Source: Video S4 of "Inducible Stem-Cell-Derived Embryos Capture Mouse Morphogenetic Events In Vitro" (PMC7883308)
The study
The authors build mouse embryo-like structures ("iETX embryos") by mixing embryonic stem (ES) cells, trophoblast stem (TS) cells and ES cells made to express Gata4 briefly with doxycycline, which form an outer layer resembling visceral endoderm. They test how far these structures follow early post-implantation development.

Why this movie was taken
To follow individual cells of the anterior visceral endoderm (AVE) type in a living structure. The Gata4-inducible cells carry Cerl-GFP, in which GFP is driven by the promoter of the AVE marker Cerl. Only GFP is shown (grey/white), so cells without it are not seen. Coloured dots mark manually tracked cells and lines of the same colour their paths; images in this analysis were aligned to correct for drift. Confocal imaging, 20 min between time points, z-step 2 µm; the printed clock runs from 00h:00m to 08h:00m. Filming in this series began around day 3 of culture; the exact start for this clip is not stated. A scale bar is drawn, but its length is not given; orientation is not labelled.

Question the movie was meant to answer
Do individual Cerl-GFP cells change position over time, and if so, how do their paths compare in direction and extent?

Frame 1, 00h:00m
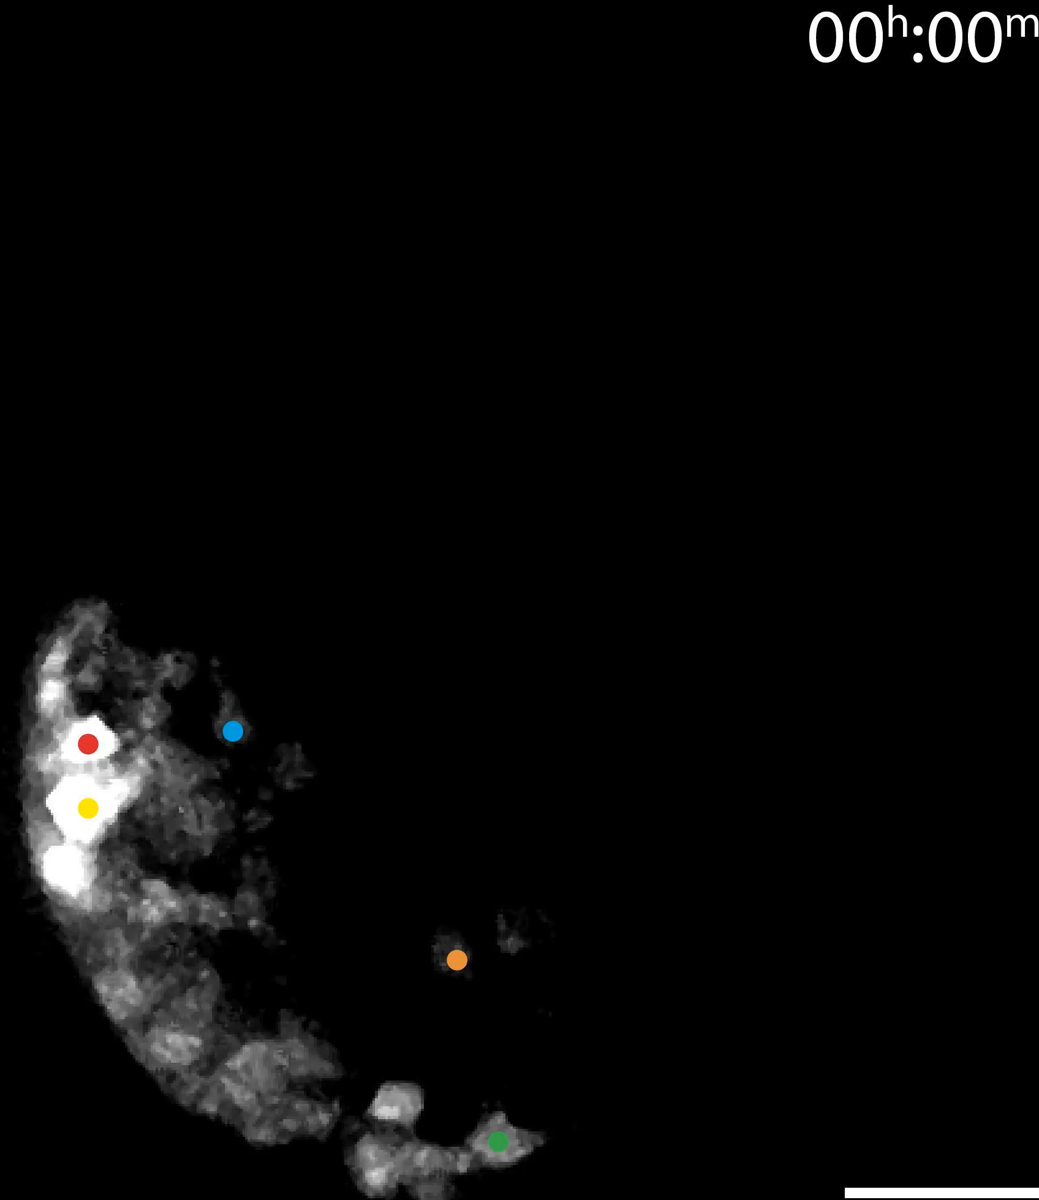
This structure is an iETX embryo. ES cells form an epiblast-like compartment, TS cells an extraembryonic ectoderm-like one, and the Gata4-induced cells an outer layer resembling visceral endoderm. Only the members of that layer that have switched on the Cerl promoter are visible, so the unlabelled compartments are inferred.

In mouse embryos, Nodal signalling induces these cells at the distal tip, while signals from the extraembryonic ectoderm restrict them elsewhere. They migrate within the epithelium toward the future anterior side, up to the embryonic–extraembryonic boundary (PMC4216468), secreting Cerl, Lefty1 and Dkk1. These antagonists of Nodal and Wnt help confine the primitive streak to the opposite side. Tracking asks whether AVE-like cells here also change position, and whether they do so together.

Cerl expression is already regionalised: reporter-positive cells form a crescent along one curved flank. Its level is uneven, with a cluster of very bright cells amid dimmer neighbours, although depth could contribute. Two tracked cells lie in that cluster, one is at the far end of the arc, and two are faint cells set apart from the crescent. A wider recording of what appears to be this same structure, with its outline visible, shows the reporter domain around the distal tip first and mostly up one flank by now. The arc's far end is therefore distal, and the very bright cluster lies proximally, presumably toward the TS-derived compartment.

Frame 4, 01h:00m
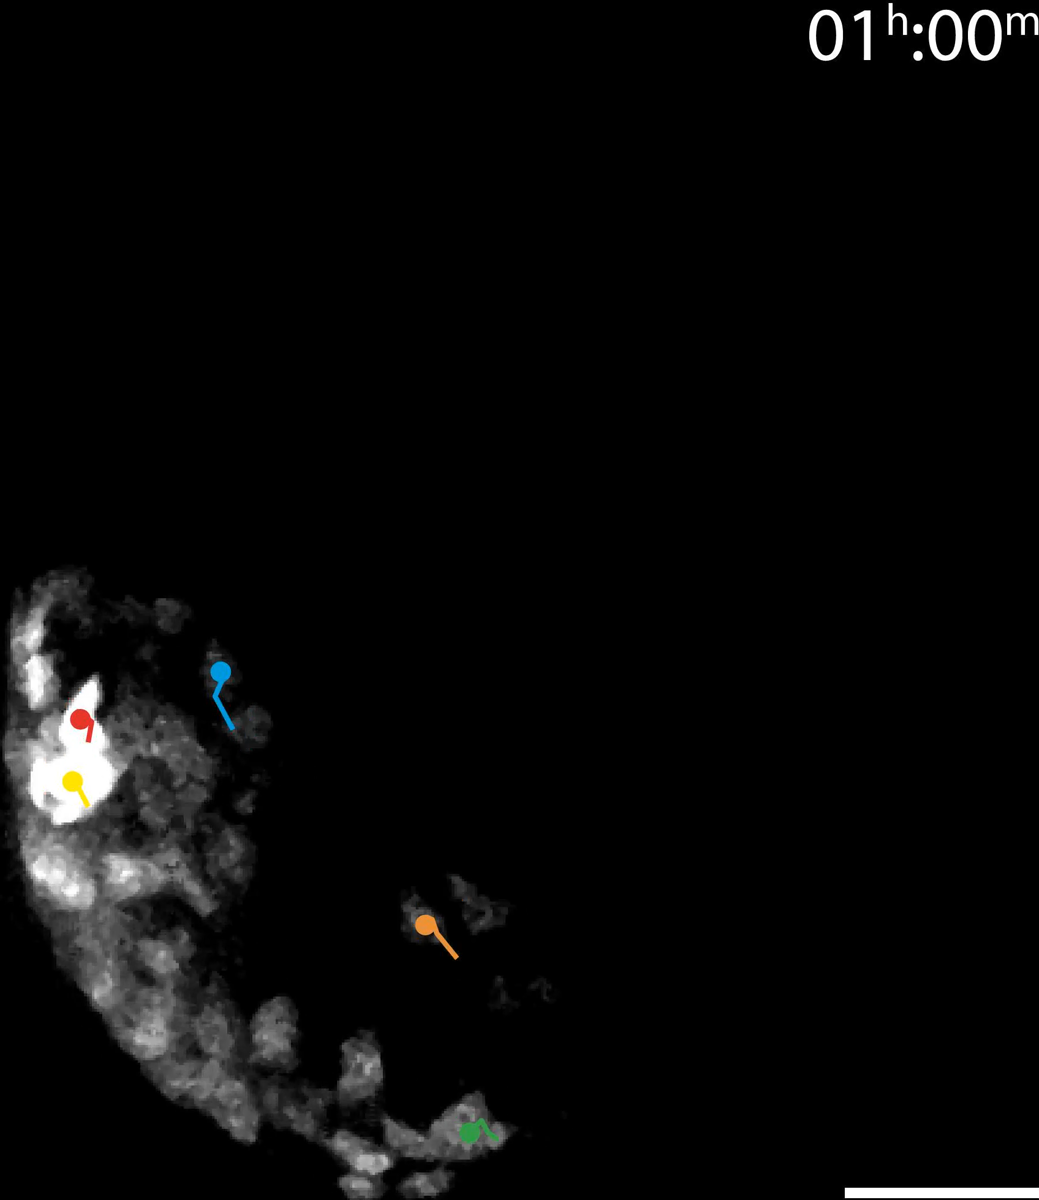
The tracked Cerl-GFP cells all shift the same way, toward the end of the crescent nearest the very bright cluster, mostly in the first 40 minutes. The crescent's outline moves with them, so much of this shared step is probably the whole structure rotating, growing or drifting rather than cells crawling.

The better evidence for cell movement is relative. The faint tracked cell inside the arc's upper part travels about twice as far as the two bright ones. The upper bright cell draws into a tapered point by 40 minutes and keeps it, resembling the polarised protrusions of migrating AVE cells in embryos, although squeezing by neighbours could also do this. The lower bright tracked cell separates from its untracked bright neighbour, which dims. GFP is long-lived, so that cell probably moved in depth or spread rather than switched Cerl off.

The crescent stays continuous, consistent with cells shifting within a connected layer; net migration is not yet established.

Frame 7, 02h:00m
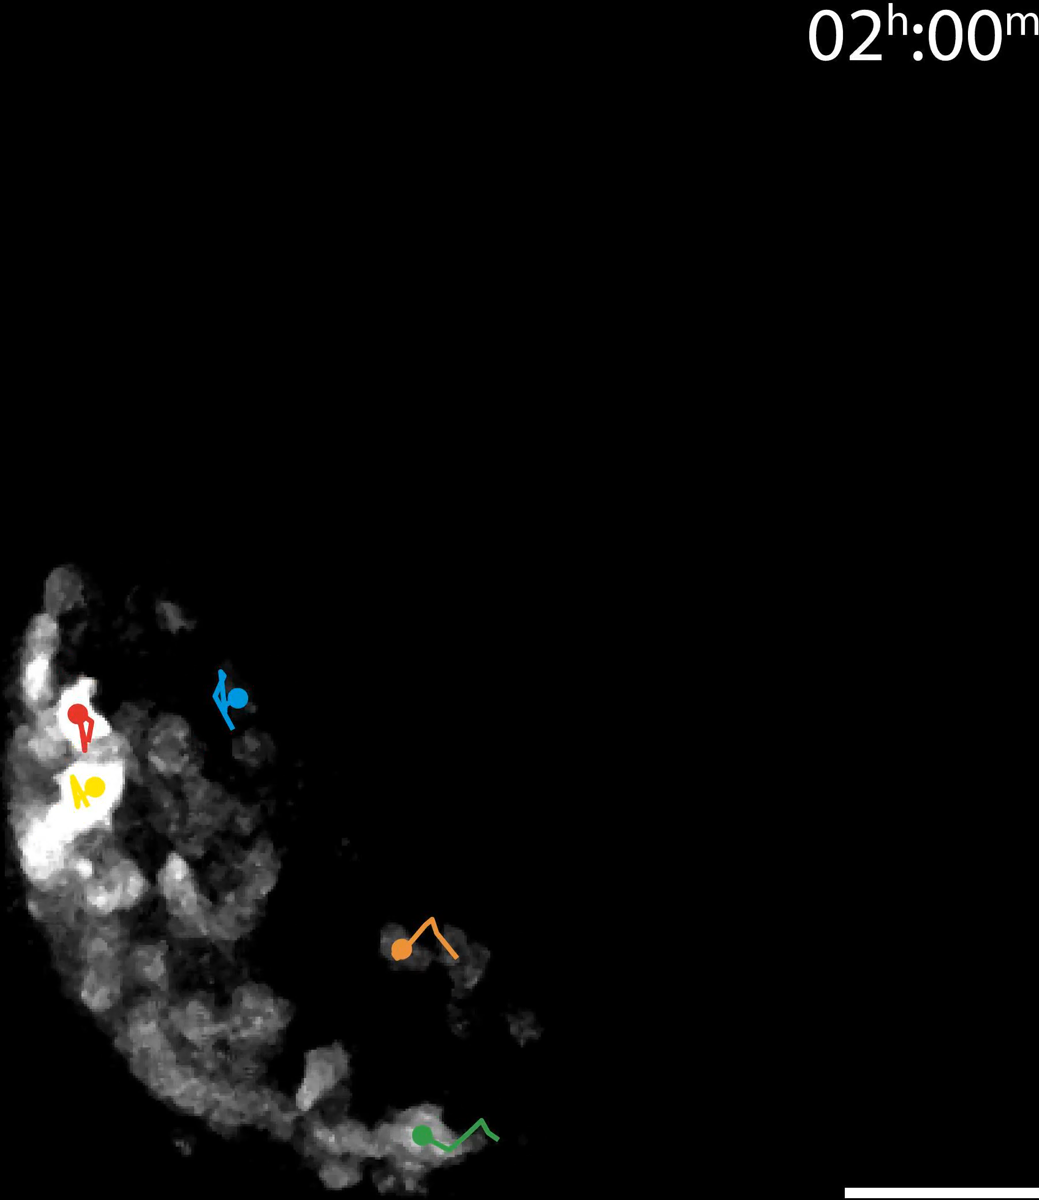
The tracked Cerl-GFP cells now follow different paths, giving the first relative evidence that the population is rearranging. All five jump back together by 01h:20m, so the first hour's shared shift was largely movement of the whole structure. The upper faint cell loses much of its earlier lead, which was weaker evidence of migration than I suggested.

What persists is at the crescent's far end. The tracked cell there advances along the arc at every step, while the inner faint cell moves mainly in the first 20 minutes. Both end closer to the very bright cluster, whose cells show little net travel. Untracked neighbours shift too, so this is probably regional convergence within a connected layer, by collective migration or tissue shortening; rotation of a curved surface could mimic it.

Within the cluster, the tracked bright cells draw apart, so they can change spacing. The upper cell's taper retracts to a short point, suggesting a transient protrusion or local squeezing.

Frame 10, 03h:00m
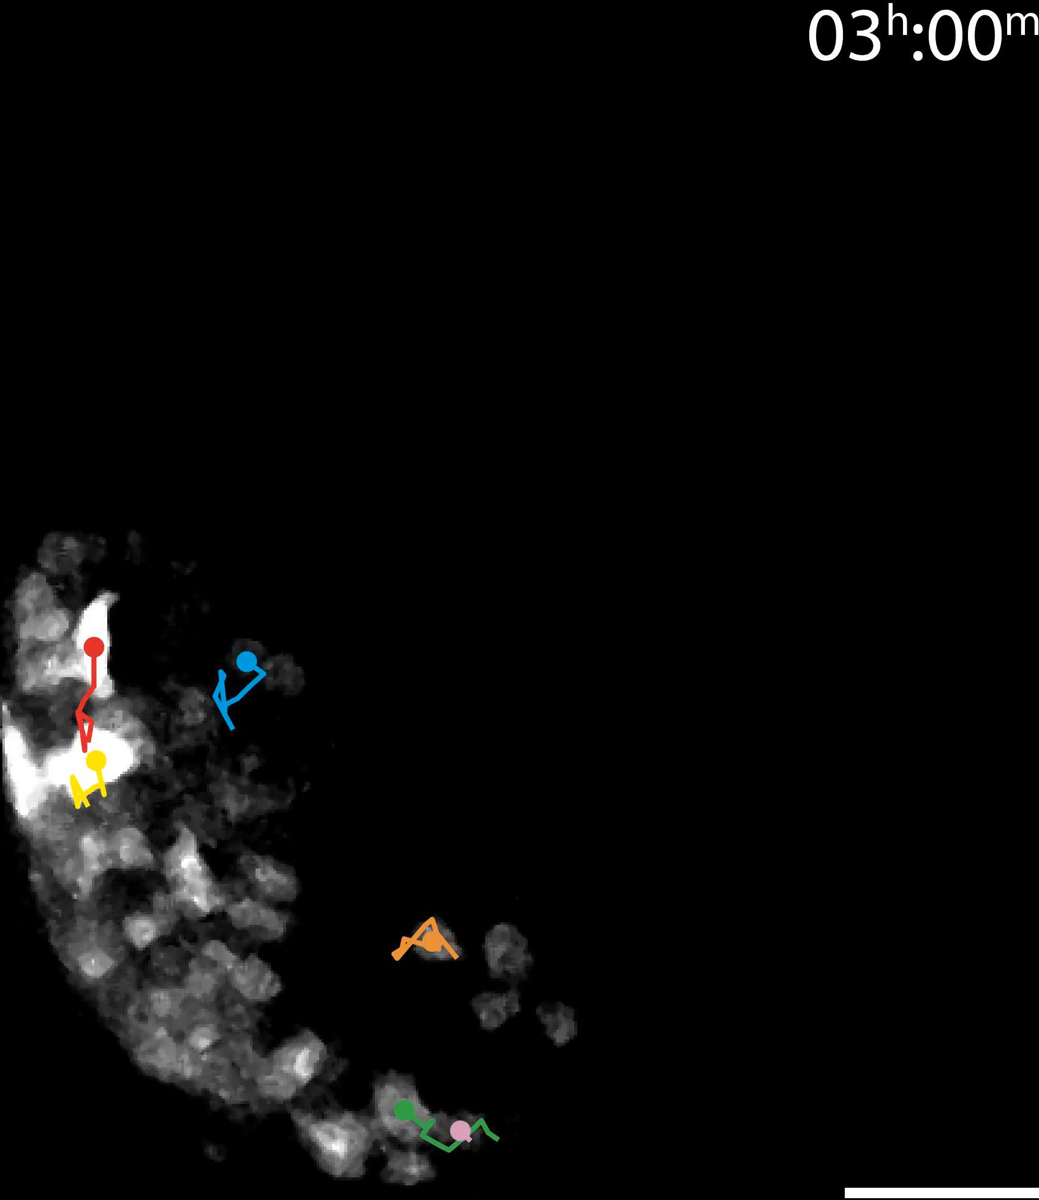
The two tracked bright Cerl-GFP cells separate as the upper one lengthens toward the end of the crescent, the clearest sign so far of individual movement. Its point extends again, and by 02h:40m a dim gap opens behind it while the lower bright cell moves slightly the opposite way. In the last 20 minutes both advance by similar amounts, so that step is partly bulk motion. The stretched shape fits a cell crawling between neighbours, as AVE cells do in embryos, but tissue tension could also stretch it.

The regional convergence I suggested now looks weaker: the inner faint cell reverses abruptly by 02h:40m and loses most of its earlier approach. Its faint neighbours move away with it, so rotation or deformation of that surface is likely. The far-end cell still gains ground overall, despite a backward step.

The far end breaks into more distinct cells, perhaps with Cerl-negative cells between them. A sixth cell, tracked from 02h:40m, trails there; its origin is unclear.

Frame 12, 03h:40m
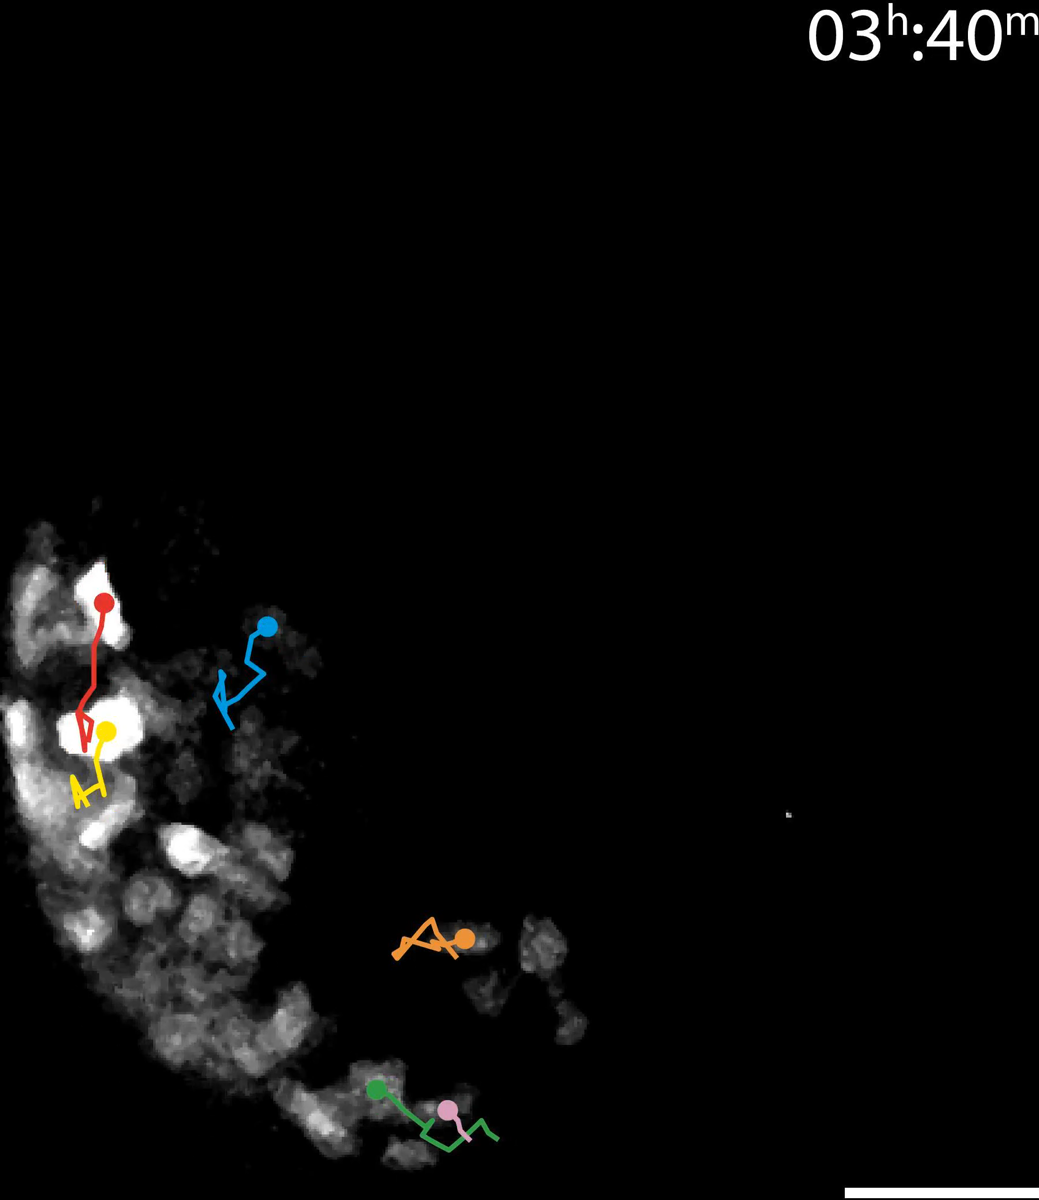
The leading bright Cerl-GFP cell keeps moving toward the end of the crescent, and its shape change makes active movement more likely. Its drawn-out, bent body becomes shorter and broader as it advances, and the dim gap behind it persists. This would fit a migrating cell extending and then pulling its body forward, although released tension could do the same. The lower bright cell follows at about two-thirds the distance, so much of the step is shared, yet their separation still grows and is now about double its starting value.

The lower cell also becomes more compact and parts from its bright neighbour at the edge, suggesting changing contacts.

The far-end cell and its trailing companion advance along the arc; the former gains on the lower bright cell but not the leader. Meanwhile the inner faint cell moves away with one neighbour, while another shifts oppositely, so uniform rotation alone cannot explain that region; local deformation or rearrangement probably contributes.

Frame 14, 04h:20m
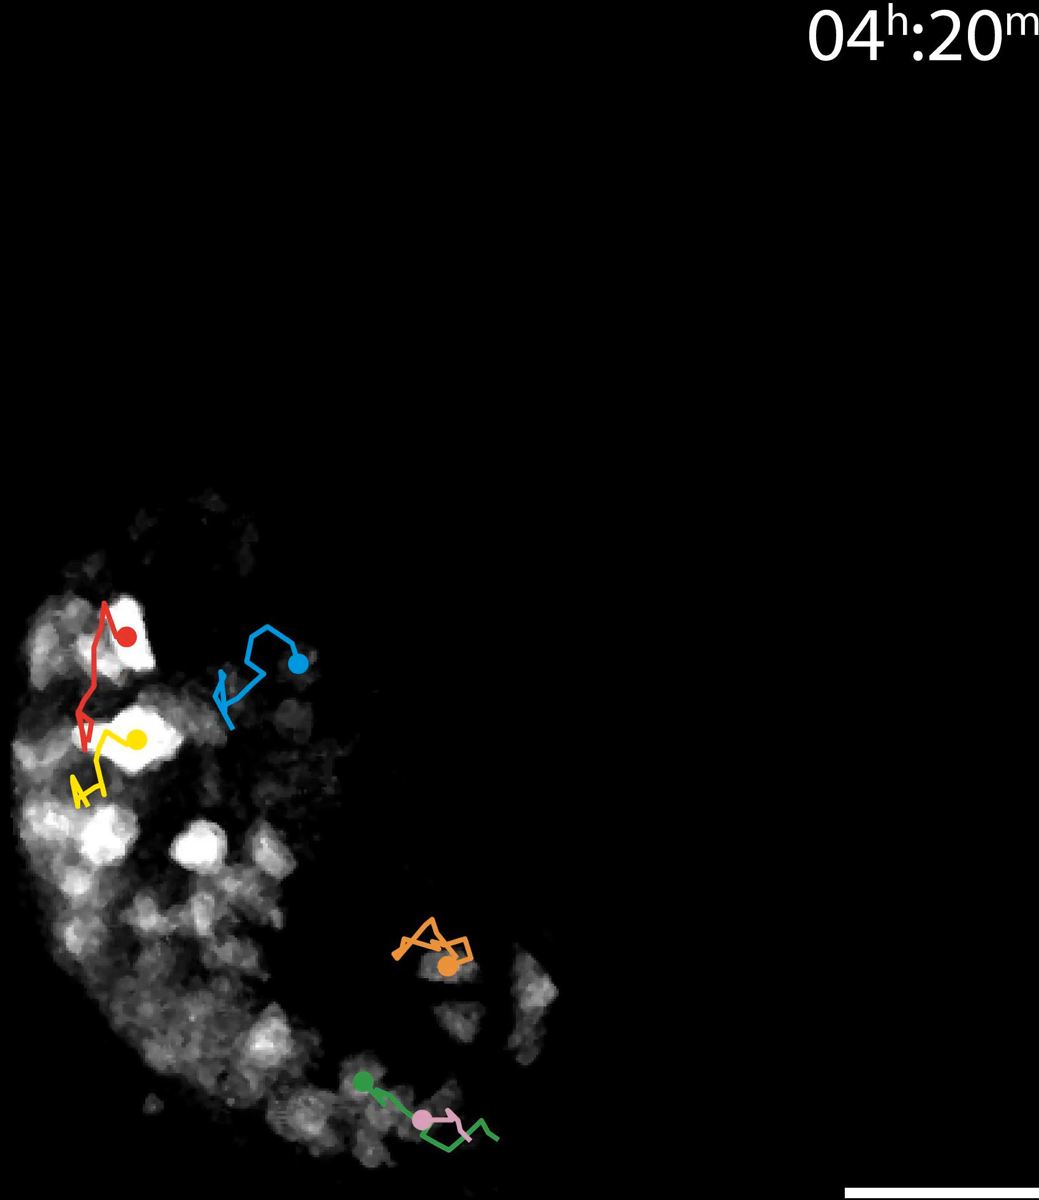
The trailing Cerl-GFP cells catch up with the leader, so the population draws together rather than being drawn out by one migrating cell. In the first 20 minutes every tracked cell shifts back from the crescent's leading end. A wider recording of apparently the same structure shows its distal pole pulling away from the well wall during this interval, so the shared retreat is mostly movement of the whole structure. The leader nevertheless falls back most, and its separation from the lower bright cell narrows to about 1.6 times the starting value. Shortening or tilting of the layer would fit, as would followers moving up behind the leader.

In the next 20 minutes the far-end cell resumes its advance along the arc with its companion and gains on both bright cells. The inner faint cell and its neighbours shift together toward the arc, so they behave as a patch of connected tissue.

The leader has lost its point and is now a compact block, suggesting its protrusion was temporary. The lower bright cell instead elongates inward, and untracked bright cells nearby round up. That could precede division, but none is seen; changed tension or viewing angle is equally possible.

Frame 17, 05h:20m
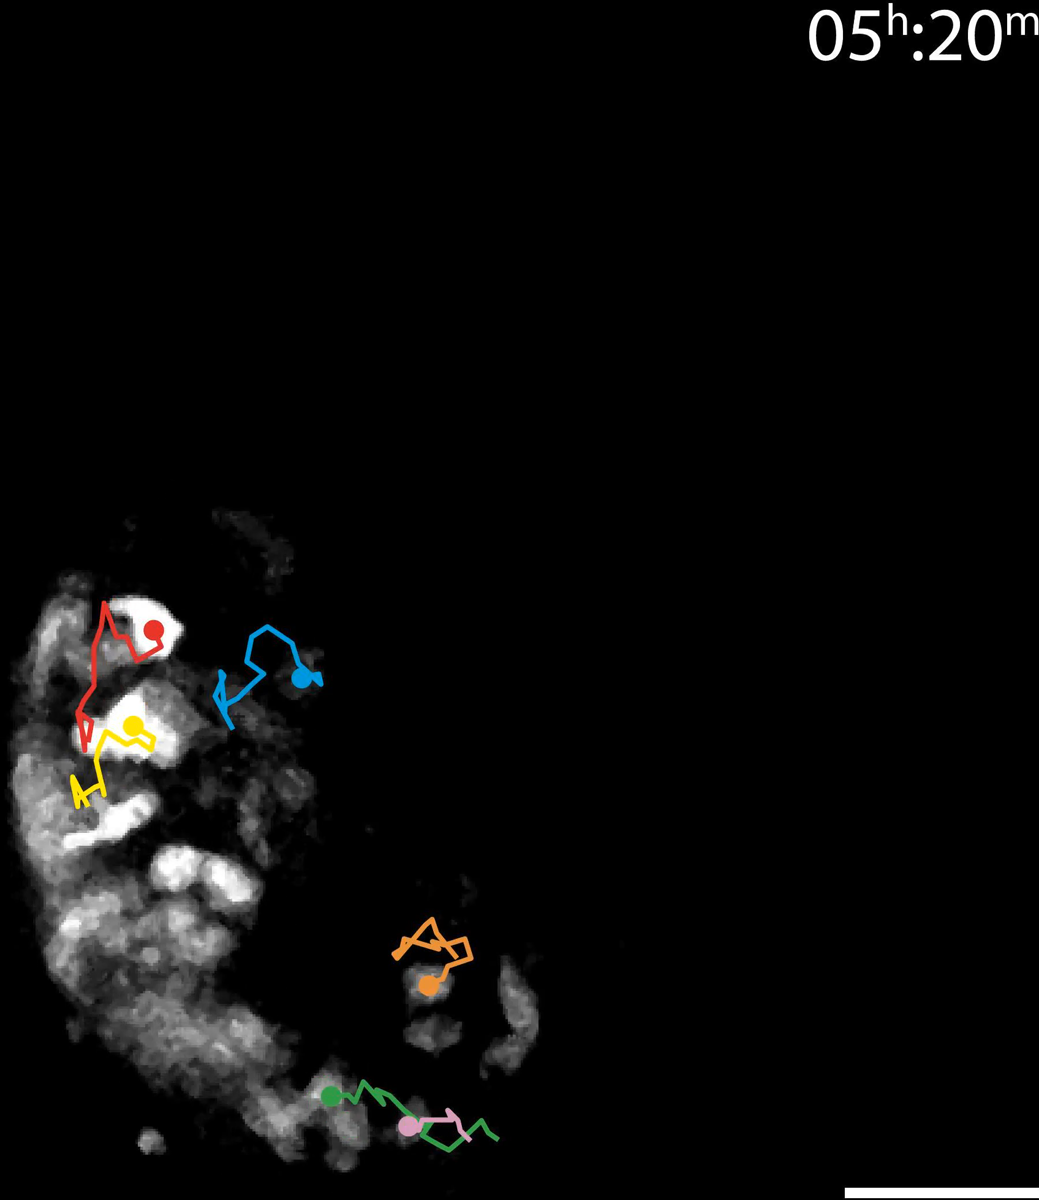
Brightly expressing cells inside this Cerl-GFP layer are rearranging, and one site superficially resembles cell division. An untracked bright inner cell is compact at 05h:00m, and 20 minutes later two bright bodies lie side by side in its place. Each is about as large and as bright as the single cell was, so the GFP signal nearly doubles instead of being shared out. A neighbour already at this site, rising in depth or uncovered by tissue movement, is therefore the likelier reading; division is not excluded, and no chromosomes are visible. The other rounded bright cell, near the flank, stretches into a thin bar, so its rounding has not clearly led to division.

The upper bright tracked cell moves inward relative to the lower one and bends around a dark space bordered by dimmer cells. It may be wrapping around a Cerl-negative neighbour. Its spacing from the lower cell barely changes.

The far-end cell advances along the arc and outpaces its companion, suggesting local rearrangement. Yet it no longer gains clearly on the bright cells, so the overall shortening I favoured has paused. Part of the movement is again shared, especially the final step toward the flank.

